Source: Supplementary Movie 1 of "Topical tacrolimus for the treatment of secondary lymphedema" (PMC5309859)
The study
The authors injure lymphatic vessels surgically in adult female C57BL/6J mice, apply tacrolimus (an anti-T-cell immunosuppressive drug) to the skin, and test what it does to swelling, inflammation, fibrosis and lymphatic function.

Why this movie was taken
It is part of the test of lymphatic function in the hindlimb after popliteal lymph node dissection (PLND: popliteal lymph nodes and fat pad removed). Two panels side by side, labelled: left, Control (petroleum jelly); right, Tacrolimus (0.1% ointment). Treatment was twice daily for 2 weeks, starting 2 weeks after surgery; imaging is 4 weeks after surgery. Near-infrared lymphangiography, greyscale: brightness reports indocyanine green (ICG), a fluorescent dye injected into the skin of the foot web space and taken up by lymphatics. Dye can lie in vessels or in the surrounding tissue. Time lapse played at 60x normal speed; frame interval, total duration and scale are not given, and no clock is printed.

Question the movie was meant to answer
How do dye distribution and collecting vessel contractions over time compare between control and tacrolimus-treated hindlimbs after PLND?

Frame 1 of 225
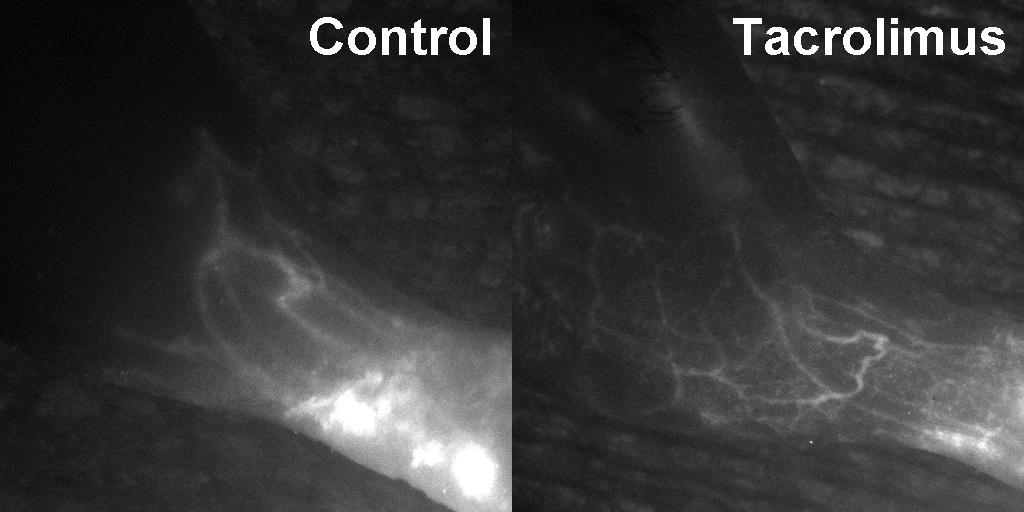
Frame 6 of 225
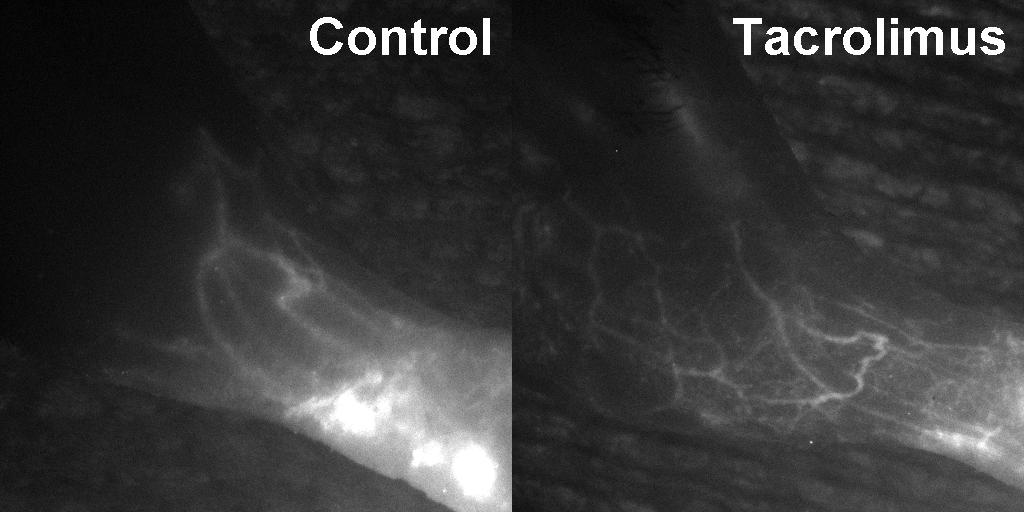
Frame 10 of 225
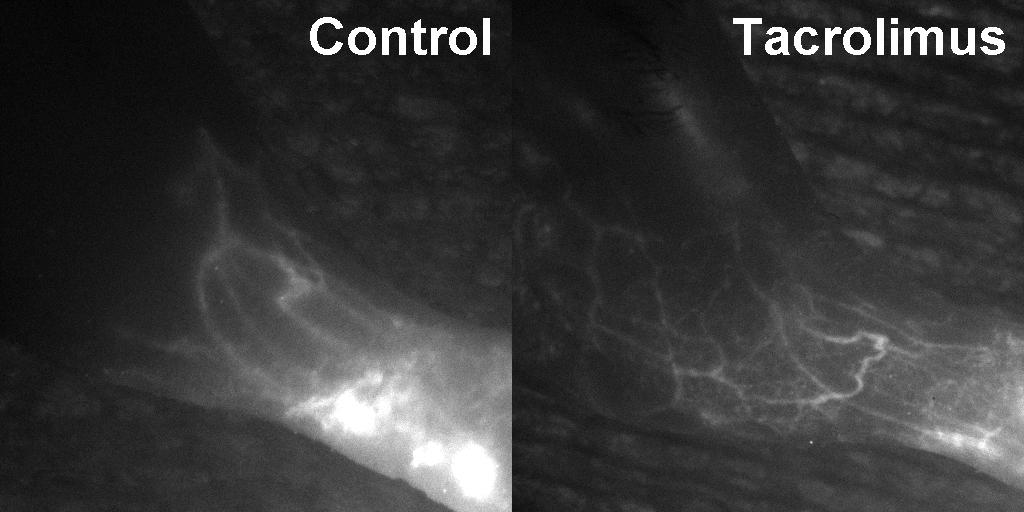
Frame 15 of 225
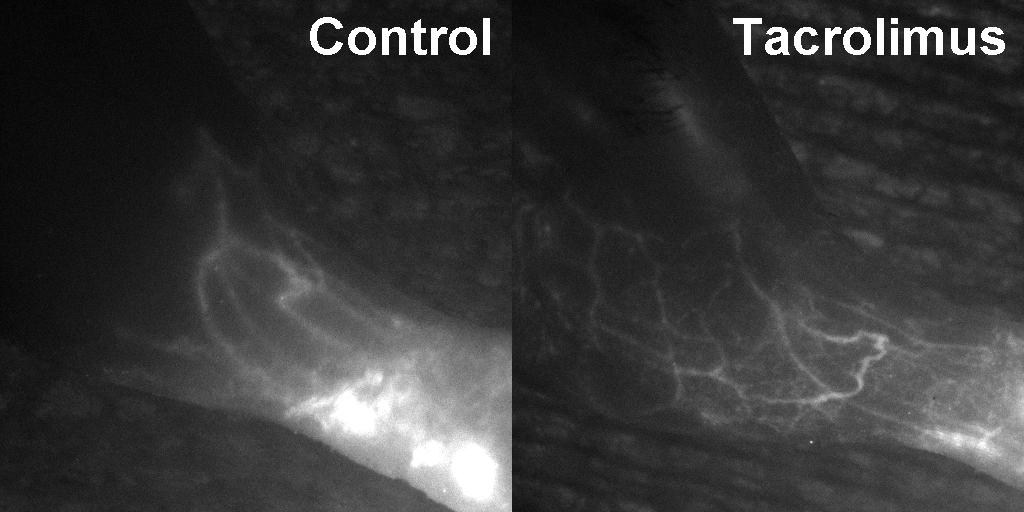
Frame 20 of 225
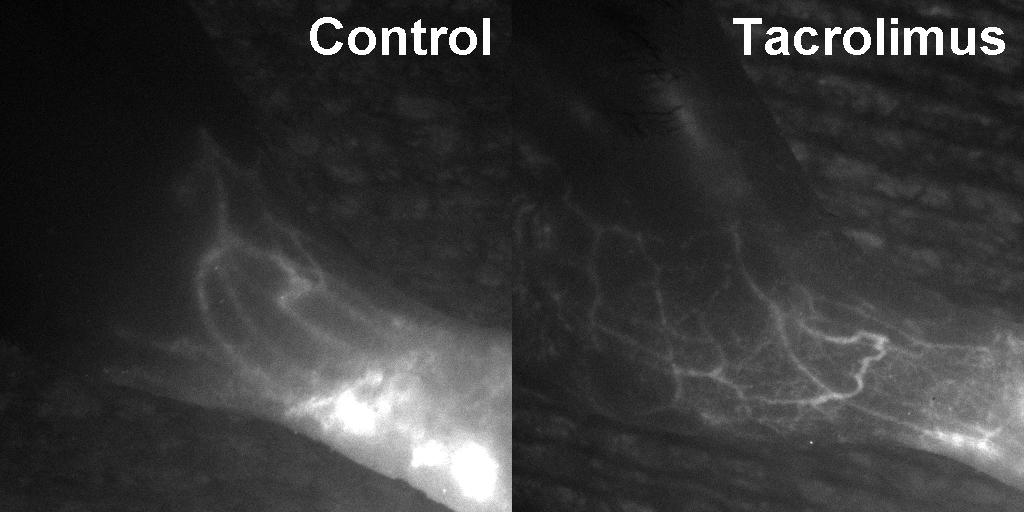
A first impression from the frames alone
Two segments near the same collateral fill and empty in opposition. Seen: through most of the movie the spur tends to be bright when the oblique collector's upper part is dim, and the reverse (correlation about -0.5 in the notes). Established: lymphatic segments can pace independently, and connected segments can exchange fluid when valves are absent or leaky. Inference: this may be a to-and-fro circuit, with lymph shuttling through the collateral, in which case frequent contractions would overstate net transport. A fixed delay along one conducted wave could also produce it. With a cycle of about 2.6 frames, aliasing makes phase uncertain.

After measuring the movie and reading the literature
Lymph vessel segments alternate in injured and uninjured limbs
In one drug-treated injured mouse leg, a bypass lymph vessel and the main lymph vessel beyond it brighten and dim in opposition, and since both uninjured legs filmed show similar opposition, ordinary stepwise pumping is the likeliest cause, though flow direction could not be seen.

Collecting lymphatics push lymph through segments separated by one-way valves. With dye inside, a segment is bright when full and dim when squeezed. The first reader saw a spur on the tortuous collateral and the upper collector brighten in opposition, and suggested lymph shuttling to and fro.

First, what is untested: flow direction, valves and muscle activity cannot be seen here, so shuttling is neither shown nor excluded.

The opposition is real in this limb. Spur and collector correlate at about -0.45, beyond all circular shifts, in 9 of 9 windows. The spur is not the main partner: the neighbouring bend gives -0.63 to -0.68, and with the bend held fixed the spur's correlation is -0.05. The spur's signal continues down the foot. Along the path, the sign changes over about 18 px.

The useful comparison is the paper's movie of unoperated limbs. Opposition appears in 2 of 2 panels there, and in 3 of 4 limbs overall; the operated control lacks it. The uninjured tacrolimus collector gives -0.64 raw and -0.83 after background removal. Opposition therefore needs neither injury nor a collateral, and ordinary serial pumping is the likeliest account, about 65%.

Several results limit this. In the uninjured control, touching blocks are a quarter-cycle apart, not opposed, and only distant pairs oppose. The uninjured tacrolimus boundary lies under hair, so it cannot be named a valve. Distant vessels in the injured limb also oppose the collector, while the collateral's descending limb does not.

A fixed conduction delay fits bend and spur less well than inversion, 0.51-0.61 against 0.98, and simulated delays were never mistaken for zero-lag inversion, 0 of 60 per condition. But right across the flip the two fits tie (0.89 and 0.88), so a wave stays possible. Dye lost from bend and spur is small beside the collector's gain (slope -0.14), weak evidence against a closed exchange.

The authors measured one region over the dominant vessel and report frequency. Figs 4 and 5 and Supplementary Figs 4, 7 and 9 show no paired timing. The nearest paper opened, PMC4785392, already images sequential lymphangion and valve action by NIR in mice; PMC10692214 cites contraction beside diastole. What is left as new is the setting, in one limb. That pulse rate overstates transport remains untested.

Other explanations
(a) One conducted wave with a fixed delay: about 13%. Against: for bend and spur, inversion with near-zero delay fits at 0.98, against 0.51-0.61 for delay alone; limited to f below 0.40 cycles per frame, 0.96-0.98 against 0.67-0.77. In a positive control, simulated fixed delays of 0.3 or 0.5 cycle were called zero-lag inversion in 0 of 60 runs each, simulated inversion in 60 of 60, at periods 1.6, 2.6 and 4.0 frames. For: immediately across the flip the two fits tie (0.89 delay of 1.1 frames, 0.88 inversion), simulated inversion gives r = -0.92 where -0.45 to -0.69 is measured, and at a period of 1.6 frames a 0.3-cycle delay fits inversion better (0.92 against 0.82). The uninjured control looks partly wave-like.
(b) To-and-fro shuttling: about 8%. For: the opposition itself. Against: opposition without a collateral in 2 of 2 uninjured limbs; box sum of bend and spur falls only 0.14 units per unit rise in the collector box (intensity is not volume, and the bend partly saturates, so weak). The decisive test, tracking boluses for direction, cannot be run on this movie.
(c) Limb movement, scatter or other optical cause: about 7%. Background is quiet, but distant vessels oppose too, and no registration test was made.
(d) Alternating shared inflow: about 4%, untested.
(e) Chance: below 1% by circular shift. About 3% is left for causes not considered.

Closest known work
Nearest: PMC4785392 (passages opened). Mouse flank collector by NIR in vivo: the valve opens during contraction of the upstream lymphangion and closes shortly after contraction of the downstream one. Same: sequential segment action seen by NIR. Differs: exposed uninjured vessel, valves resolved, no collateral. Left as new: only the setting, a collateral and surviving collector after node removal, in 1 limb.
PMC10692214 (passages opened): cites early data that one lymphangion may start contracting while adjacent ones are in diastole. Same: opposition. Differs: secondary statement, modelling paper.
PMC4742072 (passages opened): reviews adjacent lymphangions coordinated over 80% of the time with small delay. Differs: small delay, which speaks against half-cycle opposition as the rule.
PMC5147819 (passages opened): model where lymph arriving from upstream can trigger local contraction.
PMC4149501 (passages opened): NIR after popliteal node removal; collaterals, retrograde flow at day 2, pumping restored. No segment phase.
PMC1159373 could not be opened.

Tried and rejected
Rejected: gain change, saturation of spur or collector, splices; chance by circular shift; spur as the specific partner; injury or collateral as a requirement for opposition (2 of 2 uninjured limbs). Disfavoured, not excluded: fixed delay (tie across the flip).
Went against my reading: touching-block test in uninjured limbs, -0.18 and +0.11; hair over the supposed pinch; distant vessels opposing; weak r across the flip; operated control without opposition. In the all-pairs search the uninjured tacrolimus minimum -0.72 barely passes its null of -0.71; its chosen pairs pass clearly.
Correction: my first draft gave the flip as about 10 px; it is about 18 px. Skewness test failed. Not run: limb registration.

